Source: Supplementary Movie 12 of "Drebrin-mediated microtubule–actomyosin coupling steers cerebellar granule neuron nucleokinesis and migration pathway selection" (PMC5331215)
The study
The authors ask how microtubules and actomyosin work together in migrating cerebellar granule neurons from postnatal day 7 mice, using drebrin, a protein that binds actin filaments and the microtubule plus-end protein EB3. They alter drebrin function and film the cells.

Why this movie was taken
It is the control for a dominant-negative experiment. Purified neurons in culture were transfected with EB1M, a fragment of EB1 that cannot bind drebrin; the matching EB3 fragment (EB3M), which takes drebrin off microtubule plus ends, is filmed separately. Centrin2-Venus (green) marks the centrosome and also fills the cytoplasm; H2B-mCherry (red) marks the nucleus. Where the centrosome overlaps the nucleus it can look yellow. Single panel, spinning disk confocal, 46 frames. No clock, scale bar or labels are visible in the first and last frames, and the frame interval is not stated.

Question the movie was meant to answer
In neurons expressing the control fragment, how do the nucleus and centrosome move over time, in what direction, and what shape do the cells have?

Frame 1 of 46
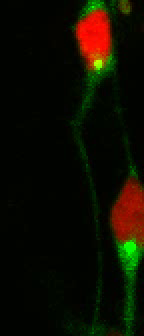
Two cerebellar granule neurons are polarised for migration along the same axis, each a compact bipolar cell whose soma is almost filled by its H2B-mCherry nucleus. In migrating granule neurons, the centrosome typically moves into the proximal leading process and the nucleus follows in a saltatory two-stroke cycle. Microtubules surrounding the nucleus and converging on the centrosome, together with actomyosin contraction, are thought to move both. Drebrin could couple the two systems by binding actin filaments and EB3 on microtubule plus ends. EB1M cannot bind drebrin, so these cells should keep that link and provide the baseline for EB3M.

The two neurons appear to be at different points in that cycle. In the lower one, the Centrin2-Venus centrosome sits just beyond the nucleus, in a cytoplasm-filled cone tapering into a stout process, while a much thinner process leaves the opposite pole, probably trailing. In the upper one, the centrosome still overlaps the tip of the nucleus that faces its long, thin, kinked process, so it is close to the nucleus or lies above or below it. Both centrosomes are on the same side of their nuclei, which predicts movement toward the lower cell's thick process, but one frame cannot show motion.

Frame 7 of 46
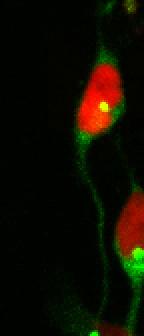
The upper neuron migrates toward its long process, as its polarity predicted, with the nucleus advancing by almost one nuclear length while nearby debris stays put. Its advance is uneven: the soma creeps forward, pauses around frames 3–4, then makes its largest step between frames 6 and 7.

The centrosome does not lead this run. The nucleus repeatedly slides past it, and it only partly catches up, so it starts at the front tip and ends overlying the middle of the nucleus. That weakens a strict centrosome-first cycle here. Actomyosin contraction or motors acting on the nucleus could be driving it past the centrosome. As the soma elongates and advances, the kink in its process moves forward and straightens, and the rear cytoplasm draws into a tapered tail.

The lower neuron's nucleus creeps the same way and closes on its centrosome, which makes little net progress. A third neuron's centrosome and nucleus come into view below.

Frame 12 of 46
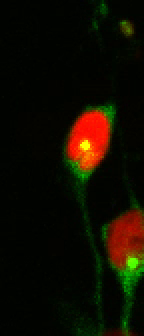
The upper neuron keeps migrating toward its long process in bursts, gaining about a third of a nuclear length on the lower cell. Debris shifts the same way by more than half as much as its nucleus, so a large part of its apparent advance could be drift.

The centrosome does lead briefly here, qualifying my earlier doubt about a centrosome-first cycle. In frame 8 it jumps to a cytoplasm-filled notch in the nucleus's front flank. In frame 9 the nucleus then advances until its middle draws level, while the centrosome barely moves. Through a pause in frames 9–11 it crosses to the other flank, then both surge forward together in frame 12. That sideways swing suggests shifting pulls on its microtubules, perhaps by cortical motors or actomyosin, realigning it with the process.

The soma also realigns: its process straightens and leaves nearer the front midline, while the nucleus ends shorter and rounder, perhaps as squeezing relaxes.

In the lower neuron, the nucleus slides slightly farther over its centrosome, a change that uniform drift cannot explain. Neither organelle keeps up with the debris, so a lagging centrosome is as likely as a nucleus-led step.

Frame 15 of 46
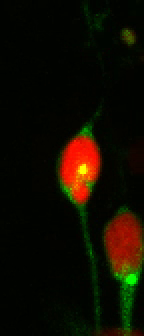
The upper neuron's nucleus leads again and is now being moulded toward the leading process. In frame 13 its front end and the centrosome surge together. In frame 14 the nuclear tip edges on while the centrosome slips back relative to it, and in frame 15 both advance, leaving the centrosome farther behind the tip than in frame 12. The tip is now a narrow lobe behind a neck, with Centrin2-Venus cytoplasm indenting both sides and a haze reaching back to the centrosome. The centrosome may lie in a groove of the nucleus. Local pulling on the nuclear envelope, or actomyosin squeezing from behind, could push out such a lobe; neither is visible here. The trailing process swings to the rear midline, aligning the soma.

The lower neuron does the opposite: its centrosome emerges from under the nucleus in frame 13 and sits clear of it, in the neck of a broadened process, by frame 15, while the rear of the nucleus barely advances. Drift cannot explain that separation. It is a centrosome-led step, so in these control cells either organelle can move first.

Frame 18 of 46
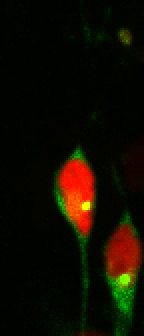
The upper neuron now advances with centrosome and nucleus more closely coupled. In frame 16 the centrosome leads, gaining on the nuclear tip. In frame 17 the nucleus pauses while the centrosome shifts to one flank and slips slightly back. In frame 18 both surge together. Debris barely moves overall, so this is real migration.

The nucleus's necked lobe has merged into a teardrop, and in frame 18 its front advances more than its rear, lengthening it. That fits forward pulling on the envelope as it is squeezed toward the process, although rear contraction could contribute. Cytoplasm gathers along the flank opposite the centrosome, while the trailing process fades to a short cone, probably thinning or withdrawing.

In the lower neuron, the nucleus follows the previous centrosome-led step, as a two-stroke cycle predicts. It advances about a fifth of its length over nearly still debris, while the centrosome slips back in frames 16–17 and only regains that ground in frame 18. The front of the nucleus therefore overlaps the centrosome again. Cytoplasm fills a wider leading-process base ahead of it, resembling the dilation that precedes somal movement in granule neurons (PMC4289176).

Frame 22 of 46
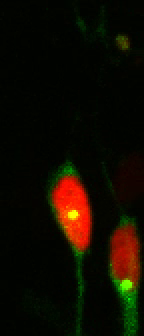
The upper neuron migrates on, with its nucleus leading again and moving past the centrosome. The nucleus runs forward in frames 19–20. Its tip then slows in frame 21 while its rear catches up. The centrosome stalls in frames 20–21 and only partly recovers in frame 22, ending near the nuclear midpoint after swinging between flank and midline. Debris drifts the same way, but by only about a third of the nuclear displacement.

The teardrop rounds into a blunter ellipse, as if the narrow tip widens once the nuclear bulk moves into it. Flank cytoplasm thins while a cap builds behind the nucleus, so the nucleus is outrunning the rear membrane. That fits pulling from ahead better than tight squeezing from behind, though contraction cannot be excluded.

The lower neuron makes no clear net advance. Its centrosome jumps forward in frame 20, then slips back, while its nucleus narrows and lengthens. The swollen process base slims without a nuclear translocation, weakening my suggestion that it heralded one.

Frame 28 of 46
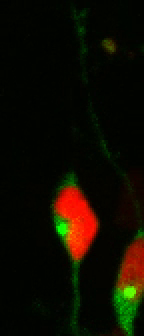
The upper neuron almost stops, but the machinery around its nucleus stays active. Its nucleus edges forward in frame 23, holds through frame 27 and creeps in frame 28, for a net gain not much beyond the drift. Its centrosome jumps forward to the flank in frame 23, slips back toward the midline by frame 25, then advances again from frame 26 and lodges in a flank notch by frame 28. It gains on the nuclear tip without passing it.

The nucleus changes from an ellipse to a kite, hollowed beside the centrosome and bulging on the opposite flank. Forces from perinuclear microtubules or actomyosin may be reshaping it without propelling it; rotation of an irregular nucleus could contribute.

In the lower neuron, the nuclear rear advances more than the oscillating centrosome, and a tapered, cytoplasm-filled swelling re-forms in the process base. A fine trailing process still extends far behind, so forward movement has not required its withdrawal. The soma is partly cropped, which limits reading of nuclear shape.

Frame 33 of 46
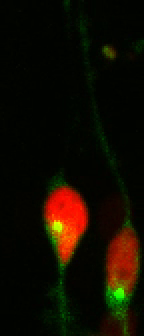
The upper neuron's centrosome makes its largest single dash so far without moving the nucleus. It stays at the flank in frame 29, darts about two-fifths of a nuclear length to near the nuclear tip in frame 30, then slips back through frames 31–33 to overlie the mid-nucleus. The nucleus creeps forward no more than the debris drifts, then its rear falls back in frame 33. A centrosome advance is therefore not sufficient for translocation here; the coupling was probably too weak, or the nucleus too firmly held.

The nuclear hollow opens forward with the centrosome, then fills in as it retreats, leaving a teardrop. Moving microtubule or actomyosin forces around the centrosome could produce this local moulding.

The lower neuron's nucleus backs up against the drift, and its process-base swelling shrinks, again without a translocation. A fainter nucleus of a neighbouring cell comes into view ahead and closes on its front, so crowding may be holding it back. Its curved trailing process straightens meanwhile, so tension there may also be drawing the soma back and sideways. Both somata shift sideways relative to debris, perhaps through shared contacts.

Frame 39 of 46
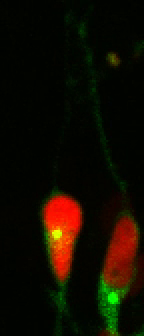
The upper neuron moves its nucleus forward by stretching it rather than translocating it whole. The tip advances well beyond the drift while the rear and centrosome only keep pace with the debris, so the nucleus becomes a longer, narrower teardrop. The centrosome swings off the nucleus to its flank in frame 35 and slips back in frame 36, then tip and centrosome surge together in frame 37. That fits pulling on the front of the nucleus through perinuclear microtubules. The rear cytoplasmic cap had largely emptied before this surge, so its loss is no evidence of a squeeze timed to the stretch, although rear contraction remains possible. A fine trailing thread is now traceable far behind, so the process I thought might be withdrawing had probably thinned.

The lower neuron's nucleus retreats while a faint neighbouring nucleus abuts its front in frames 35–38, as if partly blocked. Its centrosome leaps ahead in frame 38. In frame 39 both organelles recoil with little change in the gap between them, just as the neighbour slips rearward onto its flank. The two cells may lie at different depths, so contact is a guess. Cytoplasm again fills the process base ahead of the nucleus. The trailing process bends rather than staying taut, weakening my suggestion that tension there pulls the soma back.

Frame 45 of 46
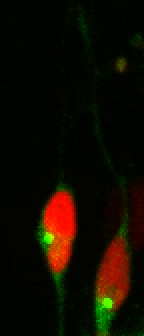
The lower neuron's nucleus now closes on its centrosome, as it did in frames 16–18. The centrosome starts clear of it in the process base, and both advance through frame 44, but the nucleus gains more, with bursts in frames 41 and 43–44. It gains about a fifth of a nuclear length beyond the drift and overlies the centrosome by frame 45, when the centrosome slips back. This fits the nuclear stroke of a two-stroke cycle and partly restores my idea that the filled process base prepares for translocation, though earlier swellings failed. There is a second explanation: the neighbouring nucleus that abutted its front slides rearward along its flank in these frames, so its path may simply have cleared. The neuron's rear narrows into a cone running into the persistent trailing process.

The upper neuron undoes its stretch. Its centrosome gains on the tip and enters a flank notch in frame 42, but the nuclear tip recoils in frame 44 and the rear backs up in frame 45, both against the drift. The narrower, spindle-shaped nucleus could reflect released forward pull or elastic recoil with continued lateral squeezing. The stretch I described was therefore not a committed translocation, and the two neurons are not moving in synchrony.

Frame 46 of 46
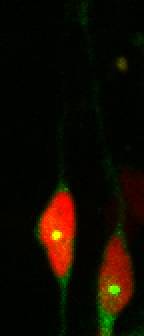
The lower neuron's centrosome slips back over its nucleus while debris barely moves. It retreats by about a sixth of a nuclear length and toward the midline, while the nuclear rear holds and the tip edges forward at most. Their greater overlap therefore comes mainly from centrosome recoil, not another nuclear step. The upper neuron's centrosome moves mostly sideways, leaving its flank notch for the midline, as the nucleus bulges on that flank and its tip creeps forward, undoing the spindle shape. Shifting microtubule and actomyosin forces could move both centrosomes, although nuclear rolling could contribute.

Over the whole movie, these control cells stay bipolar and keep each centrosome on or ahead of the front half of the nucleus or near its middle. Measured against debris, the upper neuron migrates about two nuclear lengths toward its leading process, all of it by frame 22, whereas the lower neuron ends close to where it began. Stalls and reversals are frequent, and either organelle can lead. The EB1M cells thus retain polarity and episodic nuclear movement, but the link to intact drebrin–EB3 binding needs the EB3M comparison.

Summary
Migrating granule neurons are thought to move the nucleus with perinuclear microtubules, gathered at the centrosome, and with actomyosin. EB1M should leave drebrin–EB3 coupling intact.

The upper neuron migrated in bursts toward its long, thin leading process. It gained roughly two nuclear lengths over debris by frame 22, then almost none. Centrosome and nucleus took turns leading: the nucleus overtook in frames 6–7 and 19–20, and both surged together in frames 12 and 18. Later, a large centrosome advance (frame 30) and a nuclear stretch (frames 34–39) both recoiled.

The lower neuron's centrosome oscillated between the process base and the nucleus. Its clearest two-stroke sequence was a centrosome step in frames 13–15 followed by a nuclear step in frames 16–18. A second nuclear catch-up in frames 41–44 followed a centrosome leap in frame 38, but a fainter neighbouring nucleus was then sliding past its flank, so an obstruction may also have cleared. Measured against debris, its nucleus ended little beyond its start and its centrosome about a fifth of a nuclear length behind. The frame interval is not shown, so I cannot give speeds; two sister control movies of the same length (luciferase shRNA, LacZ) carry clocks running at about two minutes per frame.

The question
The movie answers this partly. Both neurons stay bipolar, with compact somata, a leading process and a finer trailing process (frames 1, 39, 46). The upper nucleus and centrosome move toward the leading process in bursts (frames 1–22), then stall and fluctuate. The lower pair mostly oscillates, with nuclear advances in frames 16–18 and 41–44. The centrosomes range from ahead of the nucleus to near its middle, and either organelle can lead. Nuclei switch between ellipse, teardrop and spindle (frames 15, 22, 39, 46).

In the EB3M movie, by contrast, the tracked cell loses its elongated shape and its centrosome moves round to the opposite side of the nucleus. That supports a role for drebrin–EB3 coupling in keeping polarity, but from very few cells. The debris also wanders sideways on its own, so it is an imperfect drift reference.

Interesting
First, the upper nucleus travels farthest while overtaking its centrosome (frames 1–22), and the centrosome's lead in frame 30 moves nothing. This centrosome never clears the nuclear tip, whereas in the luciferase control movie it lies ahead of the main cell's nucleus in about two-thirds of frames. Nuclear motors or actomyosin may move the nucleus without a leading centrosome; in granule cells, nuclear movement needs both dynein and kinesin-1 and includes frequent backward steps (PMC11310688). I am fairly confident of the overtaking, but not of the mechanism. Acute dynein or myosin II inhibition, or centrosome ablation, could test it.

Second, nuclear indentations appear near the centrosome or perinuclear cytoplasm (frames 15, 28, 42), and the hollow follows the centrosome in frames 29–33. Nuclei are also hollowed beside the centrosome in the LacZ and EB3M movies, so this moulding probably does not require drebrin–EB3 coupling. Local cytoskeletal forces may mould the envelope. I am moderately confident, since nuclear rolling could mimic this. Three-dimensional imaging with envelope and microtubule markers, plus LINC-complex disruption, could separate the two.

Third, the neuron with the thick, cytoplasm-filled process base barely migrates, and its swellings often shrink without a nuclear step (frames 18–22, 28–33). Swelling may permit translocation without committing the nucleus to it, or the neighbour passing in the opposite direction (frames 29–46) may have blocked it late on. Confidence is low, from one cell. Many isolated cells, scored for swelling, adhesion and myosin II activity before each step, would test it.

